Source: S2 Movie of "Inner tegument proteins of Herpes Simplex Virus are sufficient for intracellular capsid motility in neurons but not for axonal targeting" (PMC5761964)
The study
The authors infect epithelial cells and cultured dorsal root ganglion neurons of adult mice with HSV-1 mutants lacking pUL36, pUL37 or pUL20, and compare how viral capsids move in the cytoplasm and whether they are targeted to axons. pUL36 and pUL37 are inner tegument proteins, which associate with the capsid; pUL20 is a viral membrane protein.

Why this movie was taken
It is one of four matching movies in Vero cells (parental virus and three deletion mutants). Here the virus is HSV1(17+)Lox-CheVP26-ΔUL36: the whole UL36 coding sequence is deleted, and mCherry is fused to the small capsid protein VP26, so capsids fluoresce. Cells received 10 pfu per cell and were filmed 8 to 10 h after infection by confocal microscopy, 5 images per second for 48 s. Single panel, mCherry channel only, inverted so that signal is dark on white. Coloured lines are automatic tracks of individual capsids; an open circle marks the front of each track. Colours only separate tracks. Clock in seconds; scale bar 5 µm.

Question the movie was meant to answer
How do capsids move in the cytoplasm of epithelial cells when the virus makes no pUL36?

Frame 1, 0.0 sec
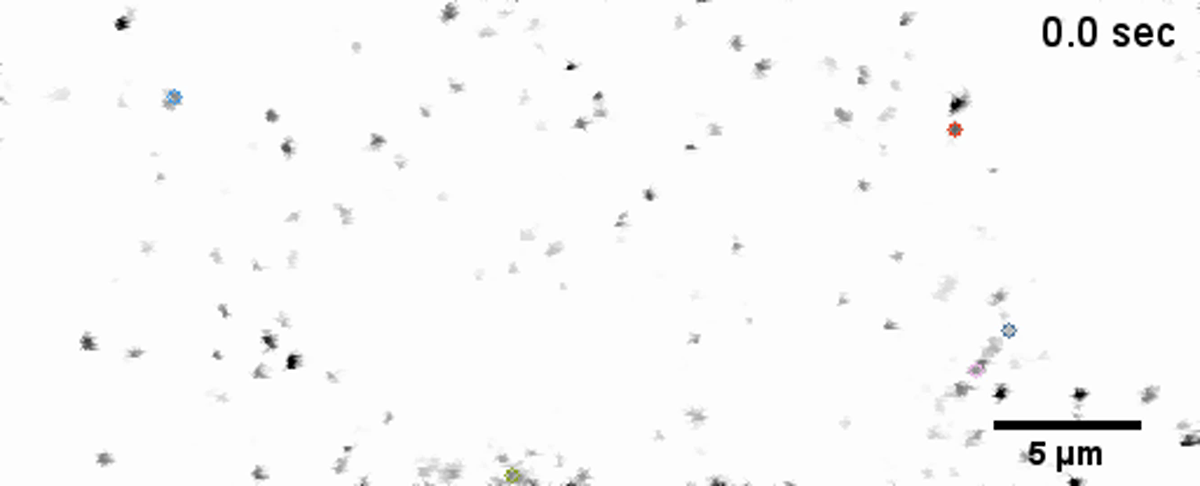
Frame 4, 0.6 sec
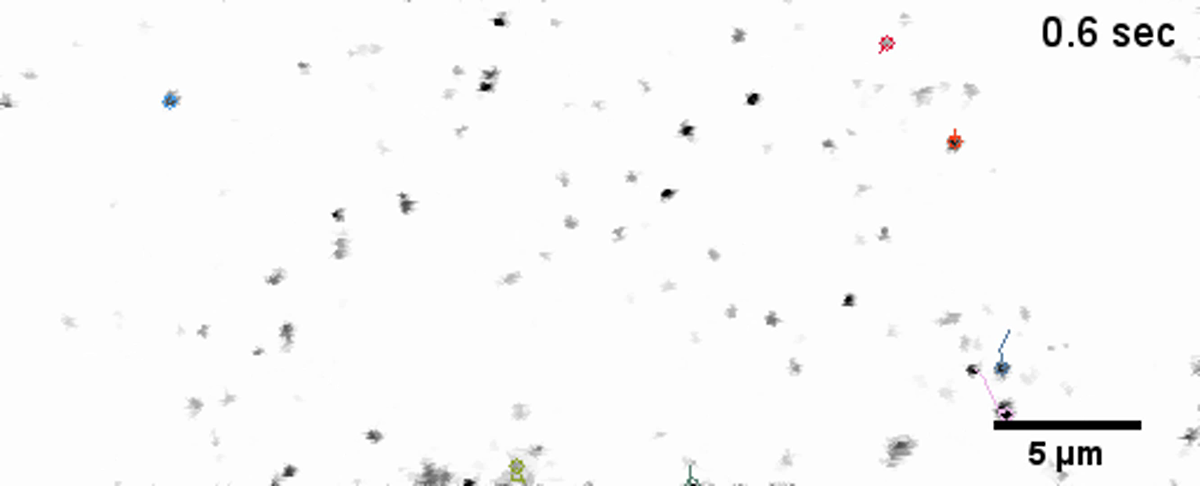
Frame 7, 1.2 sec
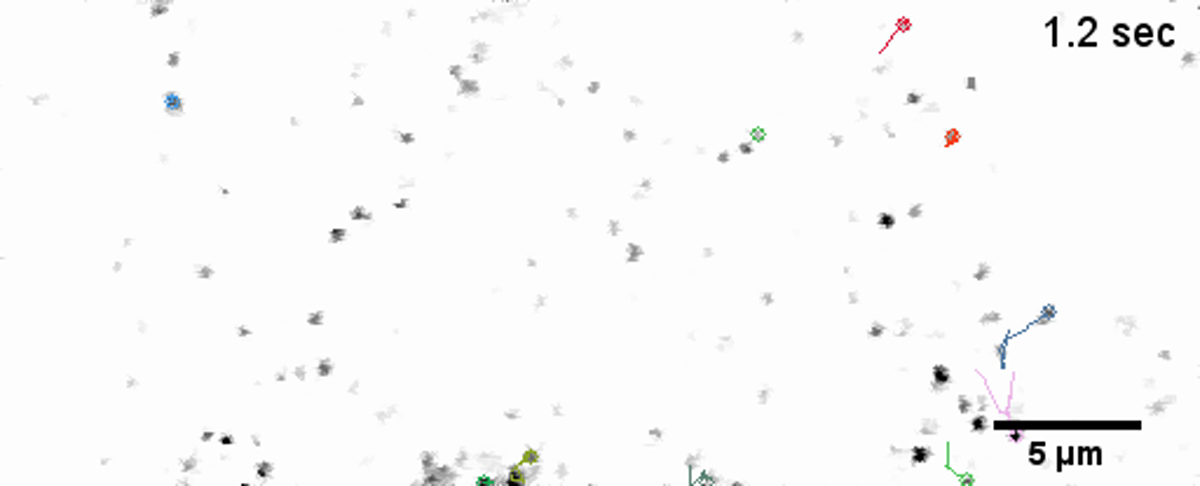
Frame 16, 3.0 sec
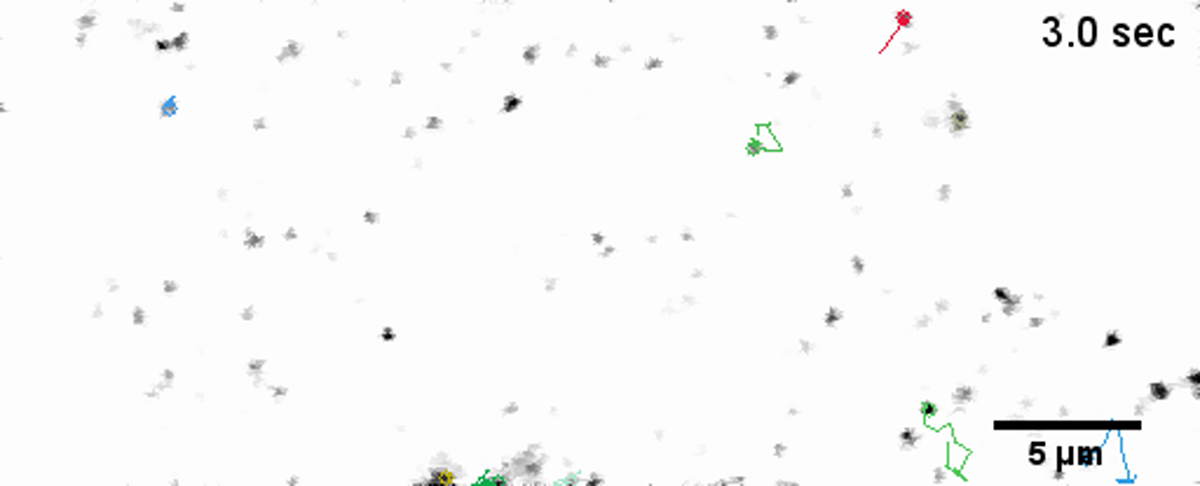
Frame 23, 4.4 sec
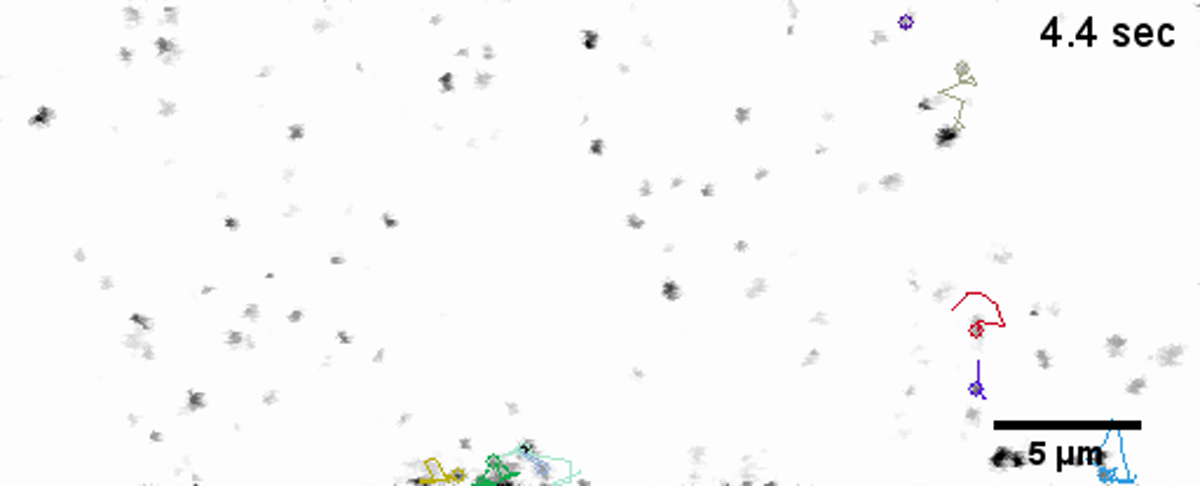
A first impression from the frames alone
Capsids without pUL36 may diffuse unusually fast for particles this large in cytoplasm. Frames: most puncta redistribute within 0.2 s, and the recoverable shifts gave 0.2-0.3 µm²/s in the earlier notes. Those notes called this hindered because it is about twentyfold below the value in water. Established knowledge: cytoplasm usually slows particles of about 100 nm far more than that, and tracers of about 40 nm often move at rates of this order. Inference: capsids stripped of inner tegument may be unusually non-sticky, late infection may loosen the cytoplasm, or active stirring may add to thermal motion. The estimate could even be low: only about half of the puncta are recovered within 0.75 µm, whereas this rate would move few that far sideways, so focus loss or a faster fraction must supply the rest. A smaller VP26-containing particle is another possibility.

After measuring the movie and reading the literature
Capsids lacking pUL36 diffuse quickly in one cell
In the one filmed Vero cell infected with herpes virus lacking pUL36, most capsid spots wander at random at about 0.3 square micrometres per second, several times faster than published for such capsids in the nucleus, but whether this is unusual for the cytoplasm, and why it happens, is untested.

Limits first. This is 1 movie of 1 field of Vero cells with the ΔUL36 virus, at 5 frames per second. The tests that "unusually fast" needs, an inert 100-125 nm tracer in infected and mock cells, energy depletion and replicate cells, cannot be run here.

What is seen: without pUL36, capsids cannot recruit motors, and most spots relocate at random within 0.2 s. I avoided linking. Image correlation loses most same-place signal in one frame while broadening. Counting partners around 8,386 spot sightings and subtracting chance leaves 0.47 within 0.75 µm against 0.27 by chance, with a mean squared shift of 0.22 µm²; bright spots agree. Jitter of an immobile punctum is far smaller, and scale bar, enlargement and Methods agree. Fits give 0.30 µm²/s, or about one fifth slow and four fifths near 0.46. Simulation rejects 0.1 or below; 0.5 fits overall slightly better than 0.3, so the upper limit is loose. Focus loss and noise explain most missing partners; a minor faster part remains possible.

What went against the reading: correlation width stops growing after 0.4 s, so the population is mixed. ΔUL20 capsids, which carry both inner tegument proteins, give only 0.043 in a one-component fit, although a mixture puts about 70% near 0.19; ΔUL37 gives 0.18. ΔUL36 spots in a neuron mostly stay in place. With one cell per virus, I can neither credit pUL36 loss nor rule it out. A permissive late-infection Vero cytoplasm is my leading inference, at about 45%; stickiness, active stirring and smaller VP26 particles stay open.

Is it unusual? The nearest opened work, on HSV-1 capsids in the nucleus, reports 0.044-0.085 µm²/s, several times slower but in another compartment. A cytomegalovirus study prints 1.24 µm²/s in cytoplasm, which is faster, though directed tracks are included and the number is doubtful. A paper on 40 nm tracers simulates with 0.45. Work on size-matched tracers was not readable.

In the source, Fig 4 shows this movie and plots track length, step speed and MSD exponent; the text says these capsids only diffuse. I found no diffusion coefficient there. The earlier paper that first published this movie was not available, so it may hold one.

Verdict: the quick motion is sound in this one field. As biology it puts a number on a diffusion the authors already named; that it is unusual, and why, is untested.

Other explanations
1. Matches between different particles: excess stands above measured chance pairs and correlation without spots also broadens. About 5%.
2. Wrong scale or clock: bar, enlargement and Methods pixel agree. About 3%.
3. A separate much faster population: simulated D of 0.3 and 0.5 with focus loss recovers 0.65 and 0.53 within 0.75 µm, against 0.46-0.47 in the data. Most loss is expected; the remaining gap of 0.06-0.19 may be noise spots (bright spots 0.60) or a minor fast part. About 25%.
4. Loss of pUL36 itself makes capsids freer. For: ΔUL36 has the highest one-component rate (0.30, against 0.18 in S3 and 0.043 in S4) and a smaller slow part than S4 (18% against 29%). Against: one cell per virus, different crowding and regions, S3 slow part only 7%, neuron spots slow. As a contributor about 35%; not excluded.
5. Active stirring: no test possible. As a contributor about 30%.
6. Smaller VP26 particles: spots are near the optical limit, about 0.29 µm wide (inference), so size is unmeasurable. The paper reports cytosolic capsids in this mutant, not that each spot is one. About 10%.

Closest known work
Nearest opened: PMC8673650, HSV-1 capsids in the nucleus, D 0.044-0.085 µm²/s, exponent 0.69-0.90, rising from 4 to 12 h. Same capsid kind; different compartment, fitting and frame rate (about 10 Hz); cytoplasmic tracks were drawn but excluded. What is left as new is a cytoplasmic number, about 4-6 times higher.
PMC3394720 (opened): cytomegalovirus capsid-tagged particles in cytoplasm, median D printed as 1.24 µm²/s (1.24e-8 cm²/s) and 0.56 with nocodazole. This is faster than here and goes against "unusually fast". Caveats: 79% of the mobile tracks fit directed motion with diffusion, envelopes not excluded, and the printed D sits badly with speeds near 0.1 µm/s.
PMC13596430 (opened): 40 nm tracers in human U2OS cytoplasm; I read a simulation setting of 0.45 µm²/s with exponent 0.70, not the measured table.
PMC11245105 (opened): 50 nm tracers slower than 40 nm in yeast; no mammalian value.
PMC12632838 (opened): no cytoplasmic capsid measurement in the passages read.
Not readable: PMC12846847, PMC4196236, PMC4620878; Etoc et al. 2018 seen only as a citation; Sandbaumhüter et al. not found.

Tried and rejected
Full-size correlation ran out of memory, redone with 3x binning. An early guess of threefold enlargement would have contradicted the 79 nm pixel; measured 2.34-fold removed the conflict. The simulation used the early 102 nm pixel, with distances and D in µm, so it is a fair but not exact calibration; its detected density was also lower (36-40 against 46 spots per frame). The claim that speed is the same regardless of inner tegument was dropped because of the S4 one-component fit and one cell per virus. S1 and neuronal counts are distorted by static clusters and used only qualitatively.

